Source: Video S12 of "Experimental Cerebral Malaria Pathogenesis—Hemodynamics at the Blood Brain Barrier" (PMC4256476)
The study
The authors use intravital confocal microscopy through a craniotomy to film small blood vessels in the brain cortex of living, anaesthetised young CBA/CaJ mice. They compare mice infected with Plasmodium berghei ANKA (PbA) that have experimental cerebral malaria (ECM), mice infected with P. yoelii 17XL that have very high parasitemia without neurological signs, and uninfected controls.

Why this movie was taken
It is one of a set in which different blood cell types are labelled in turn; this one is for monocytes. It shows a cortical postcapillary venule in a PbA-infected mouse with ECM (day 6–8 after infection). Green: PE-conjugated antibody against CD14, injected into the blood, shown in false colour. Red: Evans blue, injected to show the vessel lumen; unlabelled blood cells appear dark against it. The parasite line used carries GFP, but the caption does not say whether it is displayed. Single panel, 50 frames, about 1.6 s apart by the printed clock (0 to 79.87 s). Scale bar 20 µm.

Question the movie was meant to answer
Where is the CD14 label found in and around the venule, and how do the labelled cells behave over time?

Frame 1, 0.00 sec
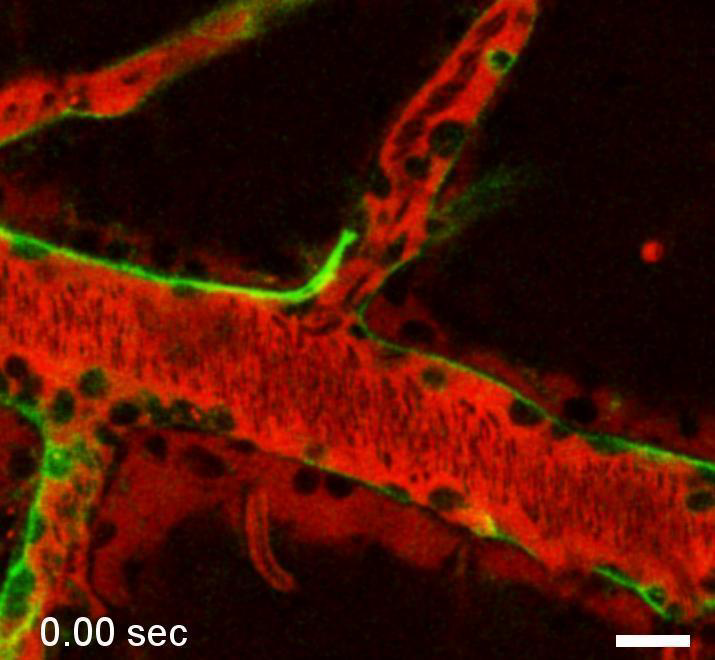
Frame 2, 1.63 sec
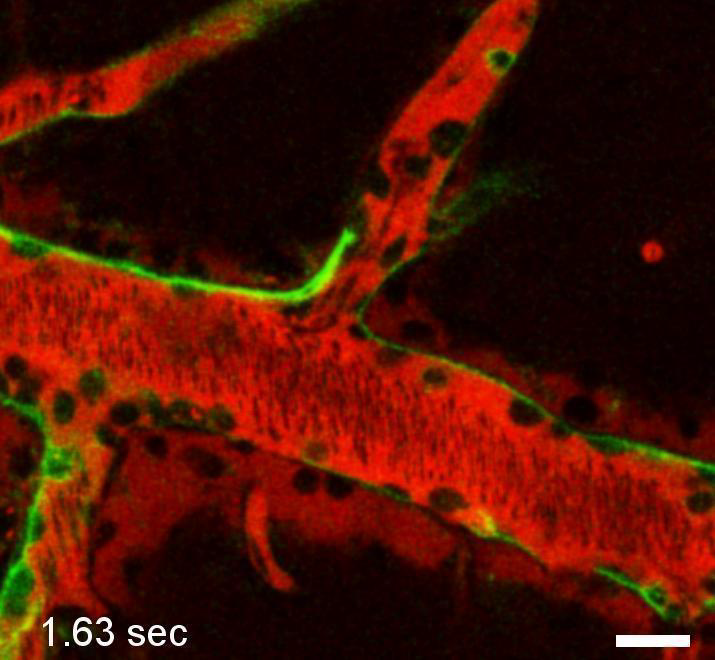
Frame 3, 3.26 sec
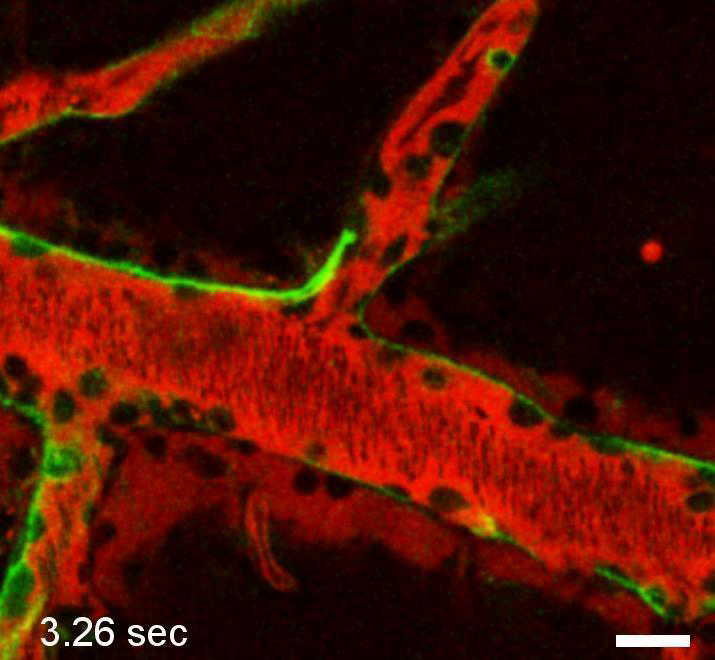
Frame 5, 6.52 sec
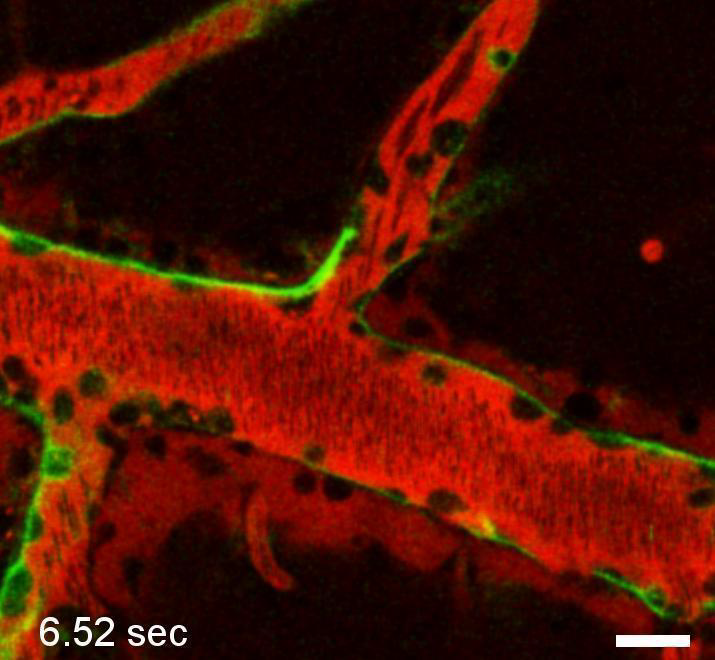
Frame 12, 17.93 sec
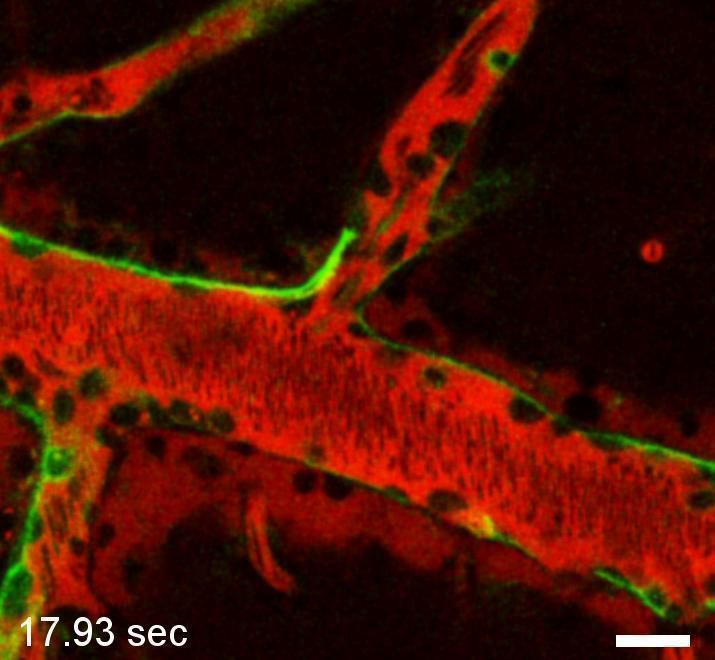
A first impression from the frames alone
The strongest CD14-labelled wall carries few leukocytes, while the densest leukocyte cluster sits on weakly labelled wall. Seen: the brightest continuous label lines the upper wall on the wide side of the venule. It wraps round the bend and stops within a few micrometres inside the upper branch. The far wall of the lower-left branch is also bright. The near wall of that branch, and the venule wall under the row of clustered leukocytes, show little label and a dark lining. This pattern stays fixed throughout. Established: the wall label is plausibly endothelial CD14 in ECM. Inference: wall CD14 and leukocyte capture may be locally uncoupled. The label could be set by flow at the confluence, by individual endothelial cells, or by CD14 shed or transferred from monocytes that have left. Adherent cells could instead shield the endothelium from antibody. A flattened monocyte could also end at the sharp edge.

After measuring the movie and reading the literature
Patchy CD14 wall label ignores where leukocytes stick
In one brain venule of a mouse with cerebral malaria, the CD14 label on the vessel wall varies more than five-fold between stretches, and adhering white cells lie beside about as many bright stretches (9 of 15) as dim ones (7 of 13), so no link between label and sticking was found.

Two tests this finding needs cannot be run here: an isotype antibody, and a second vessel from a sick mouse. What follows is one venule, with one FTY720-treated vessel beside it.

In experimental cerebral malaria the venules of the cortex acquire CD14 on their inner surface. The first reader noticed that the brightest wall seemed to carry few leukocytes while the densest row of leukocytes sat on a dim wall, and proposed that CD14 and leukocyte capture are locally uncoupled.

The unevenness is real. Over nine wall stretches, median peak label runs from 177 (upper wall and bend) and 139 (left wall of the lower-left branch) to 32 under the leukocyte row and 24 on the wall opposite the bright branch wall. Summing across the wall, which guards against a tilted wall looking dim, widens the gap. The bright stretch drops within about 2 µm at the upper branch, and the pattern holds for 80 s.

The inverse relation is not supported. Cells lie beside 9 of 15 bright bins and 7 of 13 dim bins; label and contact are unrelated over 44 bins (rho 0.05, p 0.72), and nine other definitions of contact give rho between -0.10 and 0.08. The measurement does find the leukocyte row (75% contact), but would miss a modest relation, below about 0.4. 'Uncoupled' survives only as 'no relation detected'.

Some results went the other way. Four of nine walls are dimmer beside cells, one of them clearly (33 against 57), so local shielding is possible. The S16 stack gives a negative, non-significant trend at three depths (about -0.3, p about 0.3).

S16 is also patchy, with a bright stretch through roughly 20 µm of depth. In hyperparasitaemia anti-CD14 gives no wall peak, and in sick mice PE antibodies to CD8 and CD4 give none either, which argues against sticky antibody or leak.

The best reading, untested, is a mosaic of endothelial CD14. Deposited CD14, another cell at the thick bend, and section effects in the lower-left branch remain possible.

The paper prints what appears to be this vessel in Fig 2 and Fig S5A, calls CD14 activation uniform, and plots only cell densities (Fig 3; Table S5). PMC3486917 first reported venular CD14 and suggested a role in recruitment; mosaic endothelium is known for VWF (PMC5154372). What is left as new is the within-vessel comparison: a modest case, useful mainly as a caution against 'uniform'.

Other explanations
1. Adherent cells shield the wall from antibody: about 0.1 as the general cause. Contact/free label ratio is 0.99-1.11 on 5 of 9 walls, but below 0.9 on 4 of 9 (0.85, 0.75, 0.84, 0.57). Three of those four are nearly unlabelled throughout; the fourth, the lower right wall, is a real local case for shielding (33 vs 57). Against: bright wall beside cells stays bright (185 vs 173; 138 vs 140), and almost unlabelled walls have few cells. In S16 the right-lower wall is 81-100 beside cells vs 81-88 free, but the upper right wall is dimmer beside cells (71-85 vs 87-106).
2. CD14 from plasma or departed monocytes, placed by flow: about 0.15. Not tested. Both S12 and S16 have a bright stretch next to a branch mouth; n = 2.
3. Flattened monocyte, perivascular macrophage or other cell at the thick bend: about 0.1. Bend label is up to 16 px wide vs usual 8-10, with green fuzz outside it. Cannot explain 107 µm of continuous line.
4. Optical section or wall tilt: about 0.1. Green haze across the lower-left branch lumen (41 vs about 20 elsewhere) suggests labelled floor or roof, so its 'unlabelled' side may be partly section geometry.
5. Non-specific antibody or leak: about 0.05, given S6, S8, S13; different antibodies are not an isotype control.

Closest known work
Nearest: PMC4256476 (source, opened). Same vessel, endothelial CD14 reported but called uniform; no comparison with leukocyte position.
PMC3486917 (opened at CD14 passages): luminal CD14 on postcapillary venules, not arterioles or capillaries, in ECM; suggests a role in leukocyte recruitment; no within-vessel variation in those passages. Its Fig S5 could not be viewed.
PMC5154372 (opened): VWF mosaic between neighbouring endothelial cells; same kind, different molecule, no malaria.
PMC3118350 (opened): ICAM-1, VCAM-1 and P-selectin raised in PbA brain; adherence may differ between vessels; no wall mapping in the passages.
PMC4222339 (opened): same group's review; CD14 only mentioned.
PMC5438556 (abstract only): venular restriction of leukocyte recruitment thought to be endothelial rather than haemodynamic.
Left as new: a within-vessel measurement of CD14 wall label against leukocyte contact. Nothing like it came up in checks.

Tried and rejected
Inverse relation of CD14 and leukocytes: not found under 10 contact definitions; S16 leans that way without significance. Shielding as the general cause: 5 of 9 walls show no dimming beside cells, 4 of 9 show some. Drift, bleaching, saturation: small, though two bright walls lose 14-18%. First S16 trace was up to 20 px off on the lower right wall (rho -0.26), so it was redrawn and rerun at three depths. Flow direction: not derivable with confidence at 1.6 s per frame, so no flow claim. S17 ICAM-1 looks uneven by eye, not measured.

